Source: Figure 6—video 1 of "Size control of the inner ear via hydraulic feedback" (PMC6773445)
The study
The authors image the developing zebrafish inner ear (the otic vesicle, an epithelium that encloses a fluid-filled lumen) in living embryos, and combine measurements of cells and tissue with physical modelling to study how the organ's size and shape are set.

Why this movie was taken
It is part of the description of where cytoskeletal proteins lie in otic cells of unperturbed embryos; a companion movie shows myosin II. The embryos are transgenic. Red is F-actin, reported by GFP-utrophin, Tg(actb2:GFP-Hsa.UTRN); green is cell membrane, from Tg(actb2:mem-cherry2). The display colours are therefore not the natural colours of the fluorophores; overlap looks yellow. Single panel, 2D confocal time-lapse, 0.2 µm sampling, stated as 2 min between frames. Scale bar 20 µm. The printed clock runs from 12:00 to 20:50, apparently hours:minutes post-fertilization; the caption says 12 to 32 hpf, so the end time is inconsistent. The otic vesicle lies between hindbrain and ectoderm, but the frames carry no anatomical labels.

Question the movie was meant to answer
Where is F-actin in the cells of the developing ear, and does its distribution vary over time or between regions?

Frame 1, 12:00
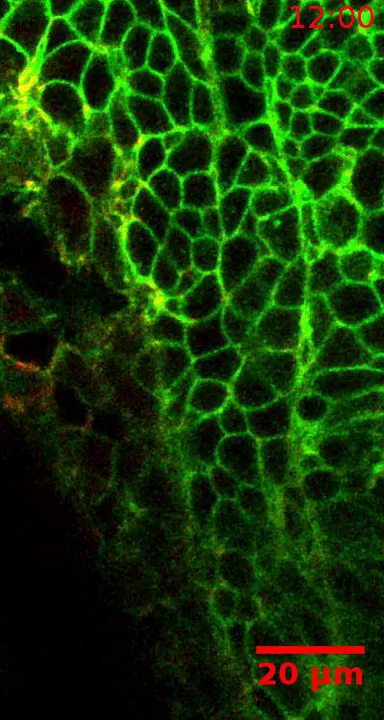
The zebrafish ear begins as the otic placode, a thickening of ectoderm beside the hindbrain. In other studies, its cells polarise into an epithelium and open a lumen inside the cell mass, then move ions and water into it so that the vesicle swells. Cortical F-actin, working with myosin II, gives each cell surface tension and stiffness, so where it concentrates should influence how cells deform and how the wall resists lumen pressure. Utrophin reports that F-actin here, against a membrane marker that outlines every cell.

At 12:00 the tissue is still solid. Closely packed, rounded-to-polygonal cells, roughly 5–10 µm across, meet on all sides, and no lumen separates them. Long, nearly straight membrane seams run between groups of cells and are probably tissue boundaries, perhaps between placode and neural tissue, although the frame does not identify them. F-actin is not yet gathered into an obvious shared apical domain within the packed cells. Its clearest enrichment is along the irregular outer margin, where a few junction-like foci stand out, probably in surface ectoderm or cells just beneath it. Weak utrophin signal inside the tissue does not mean actin is absent, because the strong membrane signal could mask a thin cortex. The test is whether F-actin later becomes concentrated on particular cell faces.

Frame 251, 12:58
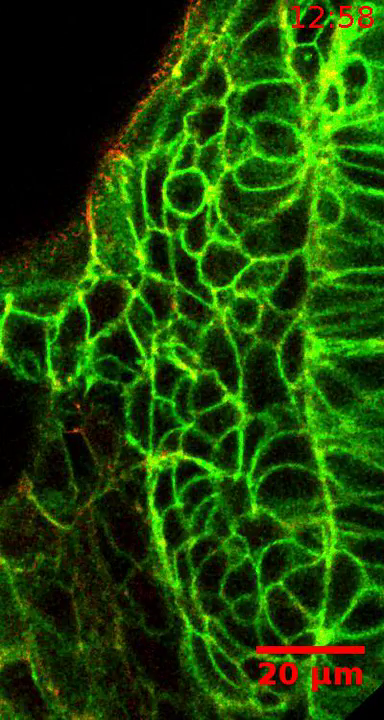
The placodal region is still solid, but its borders are now easier to interpret. Beside the long medial seam, elongated cells lie side by side, as expected of hindbrain neuroepithelium, so the seam is probably the neural basal boundary. Lateral to it, rounded and wedge-shaped cells are packed within a smoother, curved margin, with flattened cells along its edge. This could be placodal cells compacting into an epithelium, but the section has also shifted through the tissue, so not all of the new order need be remodelling.

F-actin has its clearest enrichment on the embryo's free surface, where fine utrophin speckles and a brighter cell junction appear. In other studies, periderm carries actin pegs and microridges, which these probably are, favouring a surface covering over deeper cells as the earlier actin source. Deeper cells still show no shared actin-rich apical face or lumen. One cell stays strikingly round over the last ten minutes or so, perhaps in mitosis, although no division is seen.

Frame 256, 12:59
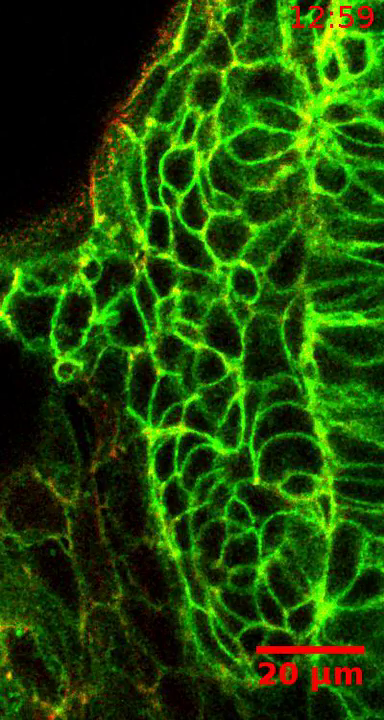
The tissue keeps its organisation over this minute or so: deeper cells stay tightly packed beside the presumed hindbrain, with no lumen and no shared F-actin-rich face. The viewed section jumps by about 5 µm along the tissue and probably also in depth. Many outlines change in the same step, and the previously round cell takes on a flatter, more angular outline. A different cut through the same packed cells explains this better than shape change or neighbour exchange, so the loss of roundness says nothing about whether that cell was in mitosis; no cleavage furrow or daughter pair appears. A dark lens-shaped cell beside the neural border can be followed across the jump, which supports one persisting arrangement of cells.

Utrophin still marks the embryo's free surface most clearly, consistent with a persistent actin-rich cortex in the covering cells. A short F-actin-rich patch on a deep cell near the neural border is a little clearer than before. It is probably a cortex or cell contact cut obliquely, so it is not yet evidence that an apical domain is forming.

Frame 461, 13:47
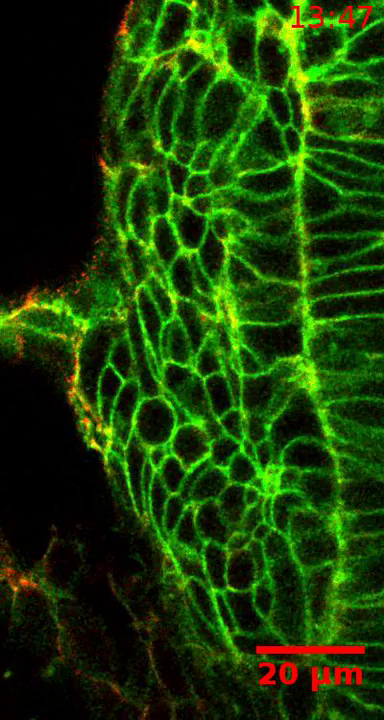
The cells beside the presumed hindbrain are probably becoming an epithelium. They started as a mix of rounded and wedge-shaped profiles, and over these 48 minutes many come to lie side by side as columns perpendicular to the neural border. Their opposite ends now meet along an internal seam, most clearly from 13:24. Further along, membranes converge on a rosette-like focus. In other epithelia, such convergence marks polarising apical ends, so these are candidate sites for future lumen opening. Patchy utrophin overlap along the seam hints at early actin recruitment, but there is still no lumen, and changes in section level may exaggerate the ordering.

Cells are also dividing as the tissue orders itself. One beside the rosette rounds up and swells between 13:29 and 13:35, elongates at 13:36, and by 13:37 is two round daughters pressed together, which then flatten against each other with utrophin along the wall between them.

The F-actin patch by the neural border lasts until about 13:15, then disappears. It lay at the presumed basal side, so it was not a forming apical domain. Utrophin remains strongest in the outer covering, especially along its inward-curving edge.

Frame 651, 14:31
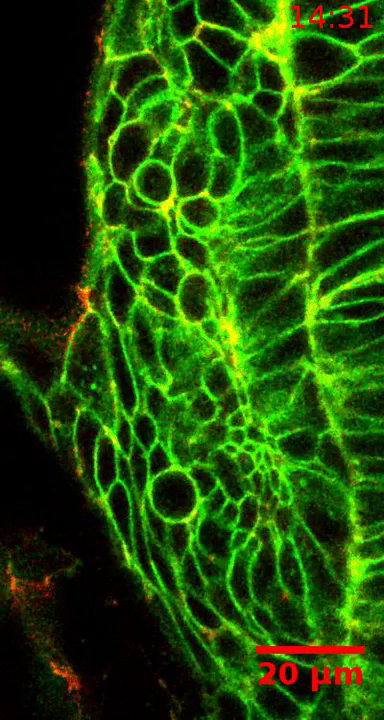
The presumed otic cells are consolidating as a polarised epithelium. The internal seam and rosette-like focus persist through this interval, with columnar or wedge-shaped cells still tapering toward them, so the order is unlikely to be just a change in section level. A second fan of tall cells converges further along the tissue, clearest from 13:55 to 14:23. By 14:31 the rosette has become a cluster of tiny profiles, probably narrow apical ends cut crosswise; no clear lumen has opened.

Cells divide beside these foci. A large round cell on the medial side of the rosette is notched at 14:19 from the side facing away from the rosette, and by 14:20 it is two round daughters, both next to the focus. In the upper fan, a cell round at 14:23 becomes oval at 14:27 and is two profiles by 14:28. In other pseudostratified epithelia cells round up apically to divide, so their position supports these foci being apical, and a furrow closing toward the apical side would leave both daughters attached there.

Utrophin keeps a patch along the middle of the seam, strengthening the case for local apical F-actin, while most lateral faces stay weak. The outer covering remains speckled.

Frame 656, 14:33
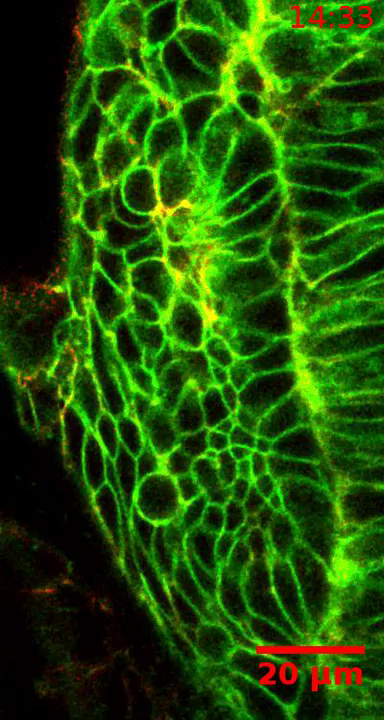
The presumed otic cells keep their apical organisation over these two minutes, and F-actin now shows more clearly where their ends meet. The tall cells of the upper fan still taper to one focus, where utrophin starts as a compact spot and extends into a short bar by 14:33. More utrophin signal lies between this focus and the patch along the seam, so the two are probably parts of one actin-rich line of apical contacts. Most lateral faces stay weaker, and no lumen has opened.

The tiny profiles in the rosette give way to larger polygons while many other outlines change in one step. Tapering cells sectioned at a different level explain this better than rapid apical widening, and the same shift may have exposed more of the actin bar: the daughter nearest the focus shrinks and leaves view just where the bar appears.

Two rounded cells lie side by side at the upper focus at 14:33, but they are not a sister pair. One of them was a separate tall cell when its neighbour divided at 14:28, so it may be rounding up in its turn. The large round cell beside the rosette shows no furrow; it may be in mitosis.

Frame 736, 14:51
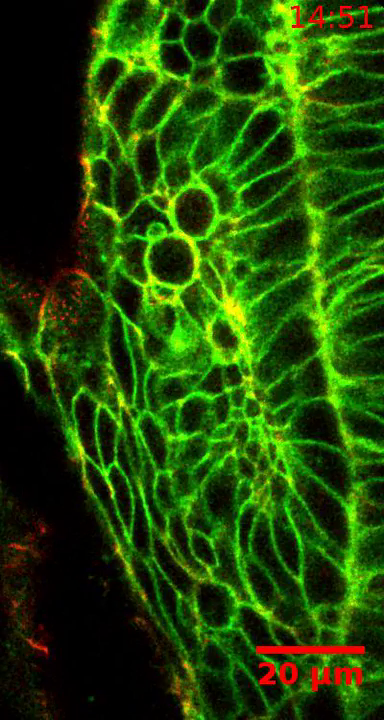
The presumed otic epithelium keeps its shared apical line while cells round up beside it, probably for mitosis. By 14:48 two large round cells, about 9 µm across, lie at the upper focus, and both remain at 14:51. Mitotic cells in other epithelia round up by raising cortical tension and internal pressure, which would fit these smooth outlines, but no furrow appears. A pair of adjacent profiles at 14:45 is followed by a single round one as its neighbour slips out of the plane, so two touching profiles alone do not prove a division; a furrow or a followed parent is needed. The round cell beside the rosette shrinks and disappears without visible daughters.

The compact F-actin bar at the upper focus fades after 14:38, through local remodelling or a section shift. Utrophin persists along the middle seam, and at 14:51 it also marks the lower convergence, where tall cells narrow to tiny ends. This strengthens the case for a continuous apical F-actin domain, still without a clear lumen.

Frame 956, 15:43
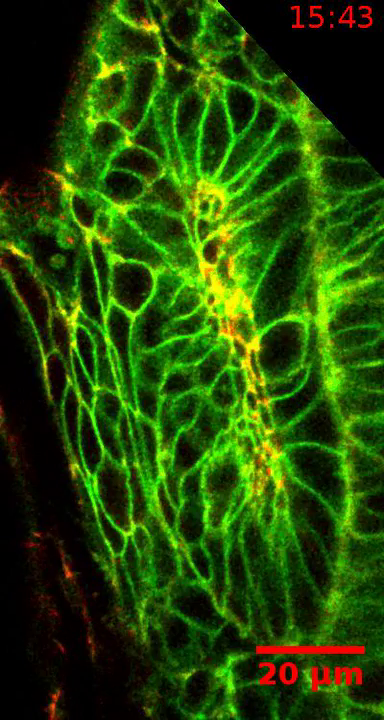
The presumed otic epithelium now has one nearly continuous apical F-actin domain. By 15:00 utrophin is back at the upper focus, in small patches where the tall cells converge, so its earlier fading was more likely a section shift than lost actin. The signal then strengthens along the middle seam, and by 15:43 it links the upper focus to the lower convergence, over roughly 55 µm. Lateral faces stay weaker, which suggests an actomyosin belt at the apical junctions, as in other epithelia.

From 15:08 small dark, F-actin-bordered profiles persist at and just below the upper focus. They may be early lumen pockets or apical ends cut crosswise; in other zebrafish work, small lumens open near the ends of the placode and later join.

The seam is held while cells divide against it. A medial cell is round at 15:30, a furrow cuts in from its basal side at 15:34, and by 15:35 two daughters both touch the actin-rich seam. Another large round cell abuts the same stretch at 15:43. In the upper fan, a tall cell broadens at 15:25, is large and round by 15:34, and narrow cells are there by 15:43; this fits apical mitosis, but no furrow is resolved.

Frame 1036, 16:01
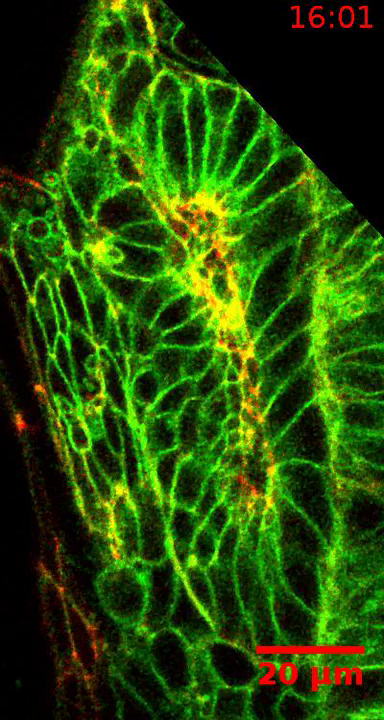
The presumed otic epithelium is exposing or enlarging an actin-rich apical network at the upper focus, and a first candidate lumen space appears at the lower one. At 15:43 F-actin borders one or two small dark profiles at the upper focus. From 15:52 utrophin outlines a mesh of tiny polygons, and by 16:01 the mesh is roughly 10 µm wide. Junctional actin belts around narrow apical ends would look like this when cut crosswise, so most of the upper profiles I called possible lumen pockets are more likely cell apices. A tilt of the section could account for much of the widening.

At the lower convergence, the cluster of tiny profiles clears from about 15:55, and by 15:58–16:00 a dark space of roughly 4 by 8 µm lies there, edged by F-actin, with tall cells ending on it. It may be a lumen pocket opening or the plane entering one.

Two cells divide beside the line. The round medial cell is furrowed from its basal side at 15:45 and is two rounded daughters by 15:46, both touching the seam, which narrow again by about 15:50. A lateral cell near the lower convergence also becomes two profiles at 15:45, probably daughters. F-actin stays strongest apically along the whole seam.

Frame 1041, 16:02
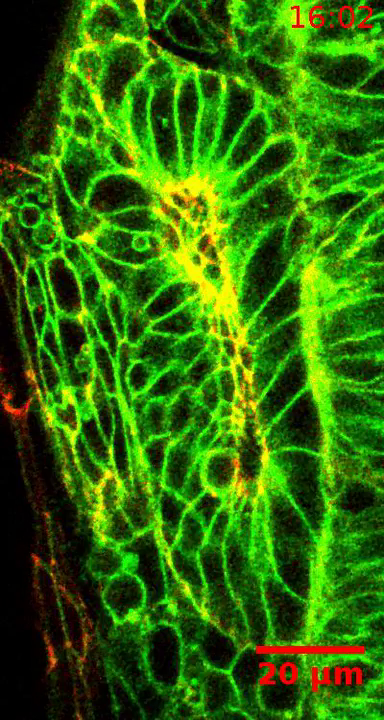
The presumed otic epithelium keeps its organisation over this minute. The field, brightness and section change abruptly, so the stronger overlap of utrophin and membrane signal along the apical line should not be read as new actin assembly.

The new view shows more of the same architecture. Around the upper focus, the tall cells form a nearly complete fan, with narrow ends in the actin-rich mesh and broad ends against the tissue border, beyond which lie the presumed hindbrain cells. The mesh of tiny polygons, most about 1–3 µm across, now continues down the seam, which supports reading it as junctional actin around many narrow apices. Lateral and basal faces still carry less utrophin.

At the lower convergence, the dark space is still there across this change of view, roughly 4 by 7 µm, bordered by F-actin, with tall cells tapering to it. It is larger than the neighbouring apices and persists in a second section, so it is a stronger candidate for a lumen pocket. A round cell appears beside it in the same step and is therefore probably just newly in section.

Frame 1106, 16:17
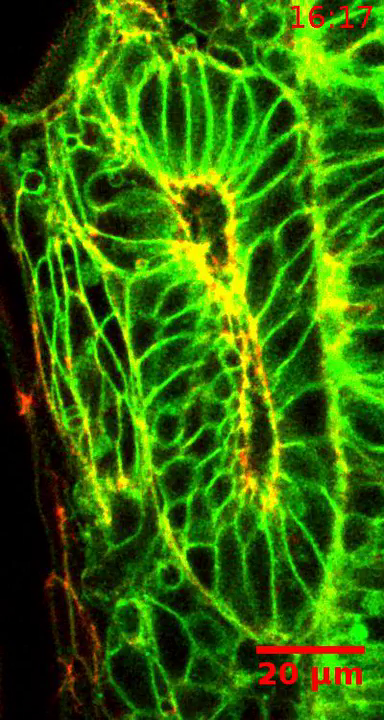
The presumed otic vesicle now shows what are probably two lumen pockets, one at each end of its apical line. At the upper focus, the actin-rich mesh persists until 16:13, then by 16:15 a dark space, roughly 9 by 15 µm, has replaced most of it, with tall cells abutting its F-actin-rich rim. Surrounding cell outlines change at the same time, so a deeper section through an existing cavity explains this better than sudden opening. The earlier mesh was then probably the cavity's apical lining seen face-on, and the lumen may have existed before I could recognise it.

At the lower convergence, the candidate pocket lengthens more gradually into a slit, about 5 by 20 µm, between two F-actin lines, which strengthens its identity as lumen. Between the pockets, opposing apices stay close together, so any connection is narrow or out of plane. Utrophin remains strongest on the lumen-facing side, where actomyosin could hold the apical surface under tension as fluid accumulates.

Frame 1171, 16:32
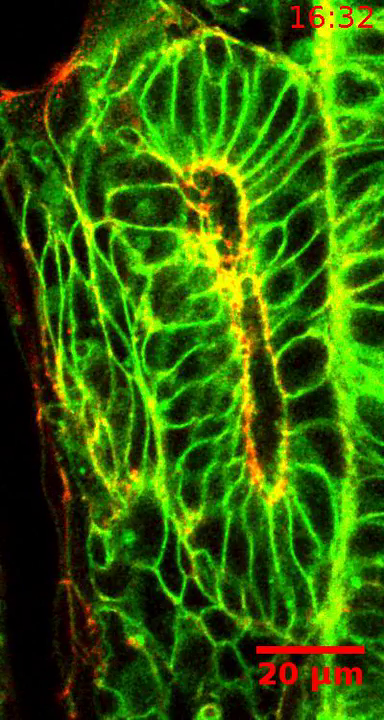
The presumed otic vesicle is probably opening its lumen further along the apical line. The lower pocket was a slit about 20 µm long at 16:17; dark space extends steadily between its two F-actin-lined walls toward the upper pocket, reaching roughly 35 µm by 16:32, while its width stays near 6 µm. Opposing apices therefore seem to be separating lengthwise, perhaps as fluid enters and contacts loosen, although a drifting section may exaggerate this. An F-actin-rich bridge still divides the pockets in this plane.

The upper pocket looks narrower after 16:28, when small F-actin-bordered loops appear along its lateral wall. These are probably apices now cut face-on, so this does not show the pocket shrinking.

Medial to the bridge, a cell rounds up from about 16:20, is furrowed from its basal side at 16:26, and by 16:27 is two round daughters that both touch the apical line. The opening seam therefore stays lined while a cell in it divides. Another round cell abuts the slit by 16:31. Utrophin stays strongest on lumen-facing surfaces.

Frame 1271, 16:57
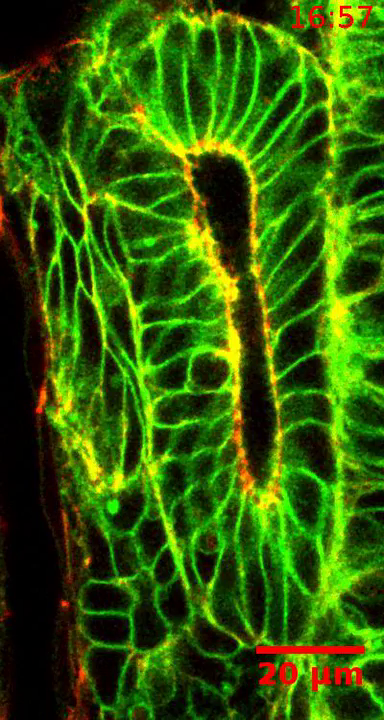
The presumed otic vesicle now has what is probably one continuous lumen, about 65 µm long, where an F-actin-rich bridge had separated two pockets. The bridge is still thick at 16:44, thins to faint strands by 16:48, and is reduced to a hazy waist from 16:52. Opposing apices there may have lost their last contacts as fluid accumulated, but F-actin-bordered loops along the upper lateral wall vanish at the same time and nearby cells become neater columns. The section has therefore probably moved deeper too, perhaps into an existing connection, so the upper pocket's widening to about 10 µm cannot all be read as growth.

Utrophin now follows a thin, nearly unbroken apical lining. It remains thickest on the lateral wall around the former bridge, perhaps a remnant of those contacts or an obliquely cut surface.

The round medial cell beside the slit divides: a notch enters from its basal side at 16:37, and by 16:38 two daughters lie stacked along the lumen, both facing it, with a new wall between them. A lateral cell rounds against the lumen by 16:48; its outline turns irregular at 16:54 and one smaller round profile is left at 16:57, which would fit a division whose other daughter lies outside the plane.

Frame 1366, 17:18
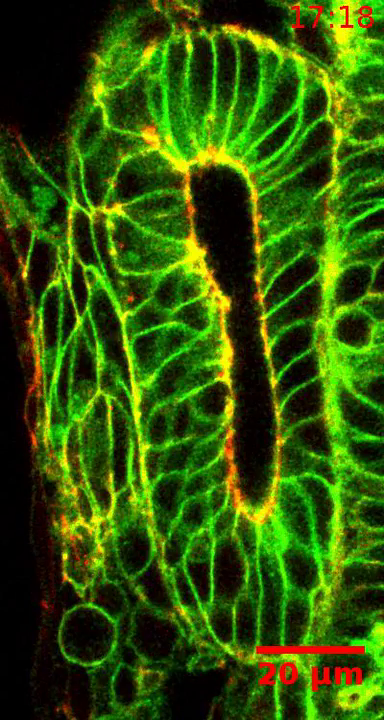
The presumed otic vesicle is consolidating one open lumen, and its former join is disappearing. The cavity lengthens little (still about 65 µm), but the waist widens from about 4 to 6–7 µm, the lower half also broadens slightly, and by 17:18 the tapered lower end is blunt. Fluid accumulation pushing the apices apart would fit this, although cell outlines change as well, so a section nearer the lumen's mid-plane could contribute. The persistent opening makes a single lumen more secure.

Utrophin still lines the lumen and stays thicker on the lateral wall than on the medial wall, even as the waist opens. A stronger lateral apical actin band is therefore plausible, but an obliquely cut surface remains possible. F-actin also persists in foci at the lateral edge of the upper fan, away from the lumen.

The rounded lateral cell is lost from view by 17:04. Nearby, another rounds against the lumen by 17:08–17:11, then shrinks to a small profile by 17:18, probably another apical mitosis, though no furrow or daughters are resolved.

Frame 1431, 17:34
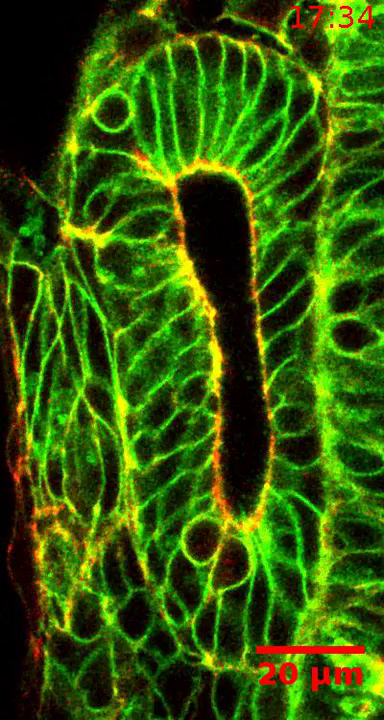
The presumed otic vesicle is widening its lumen while its wall keeps dividing. The cavity stays a little over 60 µm long, but its upper half broadens from roughly 12 to 13 µm and the waist by about 1 µm, smoothing the kink in the lateral wall. This small, fairly gradual change fits fluid accumulation, though cell outlines also drift with section level.

Another apical division is resolved at the lumen's lower tip. An elongated cell rounds up beneath the lumen by 17:28 and enlarges with a smooth cortex by 17:31. At 17:33 a furrow cuts in from the side away from the lumen, and by 17:34 two round daughters lie side by side, both next to the lumen, so both probably keep apical access. Outside the vesicle, another round cell elongates at 17:20 and pinches into a stacked pair at 17:21, also a division.

Utrophin still lines the lumen, most thickly on the lateral wall. An F-actin-rich bar at that wall's outer edge lengthens after 17:28, away from the lumen, perhaps at its contact with the covering tissue or exposed by the shifting section.

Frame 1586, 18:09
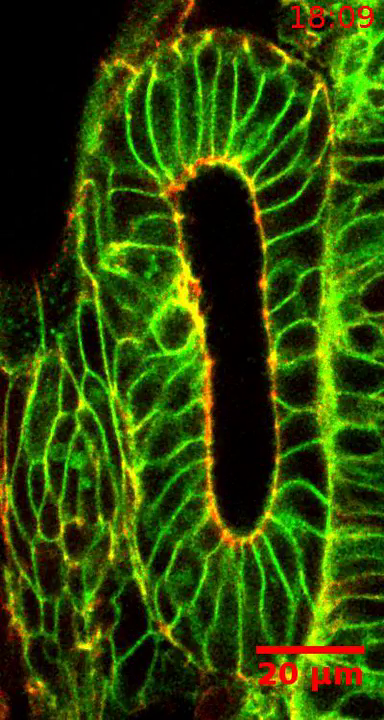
The presumed otic vesicle is making room for its lumen mainly by thinning its side walls. Between 17:34 and 18:09 the lumen widens gradually at mid-level from about 8–9 to 12 µm and in its lower half from about 10 to 13 µm, while length rises only from about 64 to 68 µm, leaving a smoother, elongated cavity. The vesicle's outer width grows by only 1–2 µm at these levels. At mid-level the medial wall thins by about 2 µm and its cells become squatter; the lateral wall also thins by 1–2 µm at its upper and lower thirds. Cells at both poles stay over 20 µm tall. Lumen pressure probably flattens the side walls more than the poles, although section drift may contribute.

The paired round cells at the lower tip are replaced by tall cells by 17:45, consistent with daughters re-elongating. A medial cell rounds up from about 17:58, shrinks to a small F-actin-edged profile against the lumen at 18:04, and by 18:06 two profiles flank a new membrane there, probably a division partly out of plane. A lateral cell also rounds from 17:57 and stays against the lumen at 18:09.

Utrophin still lines the lumen, clearly more strongly on the lateral wall and both poles than on the medial wall. Its thickest lateral patch is now confined around the former bridge. The outer lateral F-actin bar shrinks and largely disappears, so its earlier lengthening was transient or a section effect.

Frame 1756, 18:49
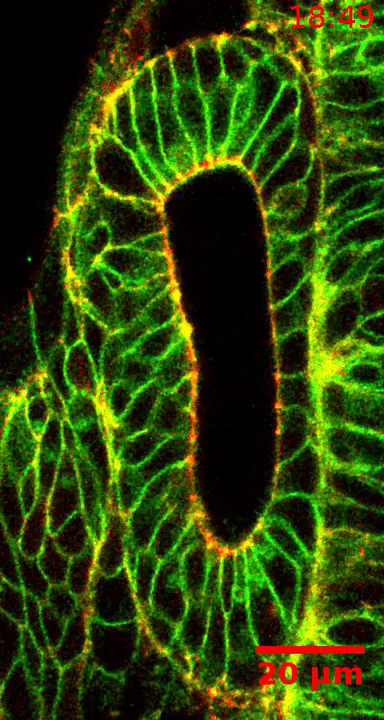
The presumed otic vesicle keeps enlarging its lumen sideways, and both side walls yield. Between 18:09 and 18:49 the cavity widens from about 15.5 to 18.5 µm above and from 12–13 to 16 µm at mid-level and below, while its length rises only slightly, to about 70 µm. The medial wall thins by about 2 µm at mid-level and above, its cells now squat. The lateral wall thins by 1–2 µm at its upper and lower thirds and keeps its height only around the middle, where it moves outward instead. Polar cells remain over 20 µm tall. Lumen pressure probably stretches regions with different mechanical resistance unequally.

The section jumps at 18:49: the lumen's upper lateral edge becomes square in that one step, so this is a new cut rather than reshaping; the width gain was already there just before. The thick lateral utrophin patch shrinks gradually to a small knob as that wall straightens, so the patch was a local remnant or oblique surface. Even without it, the lateral and polar linings stay brighter than the medial lining, roughly 1.5-fold at their peak. The membrane marker is also brighter there, so only part of this need be F-actin itself.

The rounded lateral cell flattens or leaves the plane by 18:16 without resolved daughters. A small round profile beside the upper lumen at 18:40–18:47 is lost at the section jump.

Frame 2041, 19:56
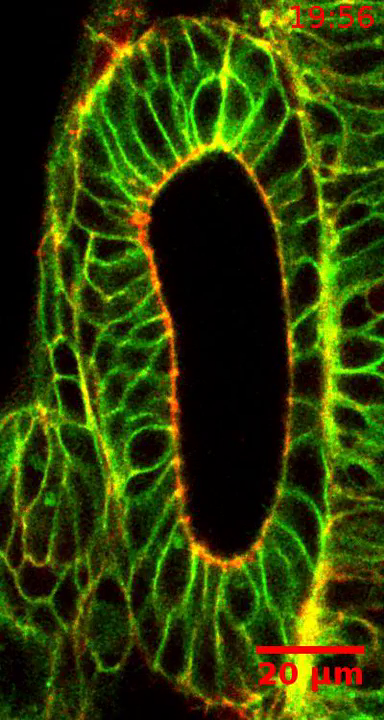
The presumed otic vesicle makes room for its lumen partly by expanding outward and partly by thinning its wall. Between 18:49 and 19:56 the lumen widens gradually, from about 18 to 24 µm above, 16 to 22 µm at mid-level and 16 to 20 µm below, and lengthens to about 75 µm. Outer width grows by about 3 µm at the upper and middle levels, roughly half of the lumen's gain, and hardly at all below. The lateral wall thins by about 2 µm throughout. The medial wall, already squat, changes by about 1 µm or less at mid-level. Squat medial cells may be resisting further flattening, or wall growth may be partly keeping pace with fluid pressure; polar cells remain tall.

At the upper pole, a tall cell rounds down toward the lumen from 19:43, a furrow enters from its basal side at 19:49–19:50, and by 19:51 two daughters share a new wall that runs to the lumen; both re-elongate by 19:56. At the upper lateral corner, another cell rounds up with a clearly utrophin-positive cortex at 19:11–19:15, then shrinks to an F-actin-rich remnant by 19:17 without resolved daughters. A mid-lateral cell is round against the lumen from 19:47 and is still oval at 19:56.

Utrophin forms a knob at the upper lateral corner by 19:56, where narrow cell ends converge, perhaps a local apical actin focus or an obliquely cut surface. The lining stays continuous, and about 1.5 times brighter on the lateral wall and poles than on the medial wall.

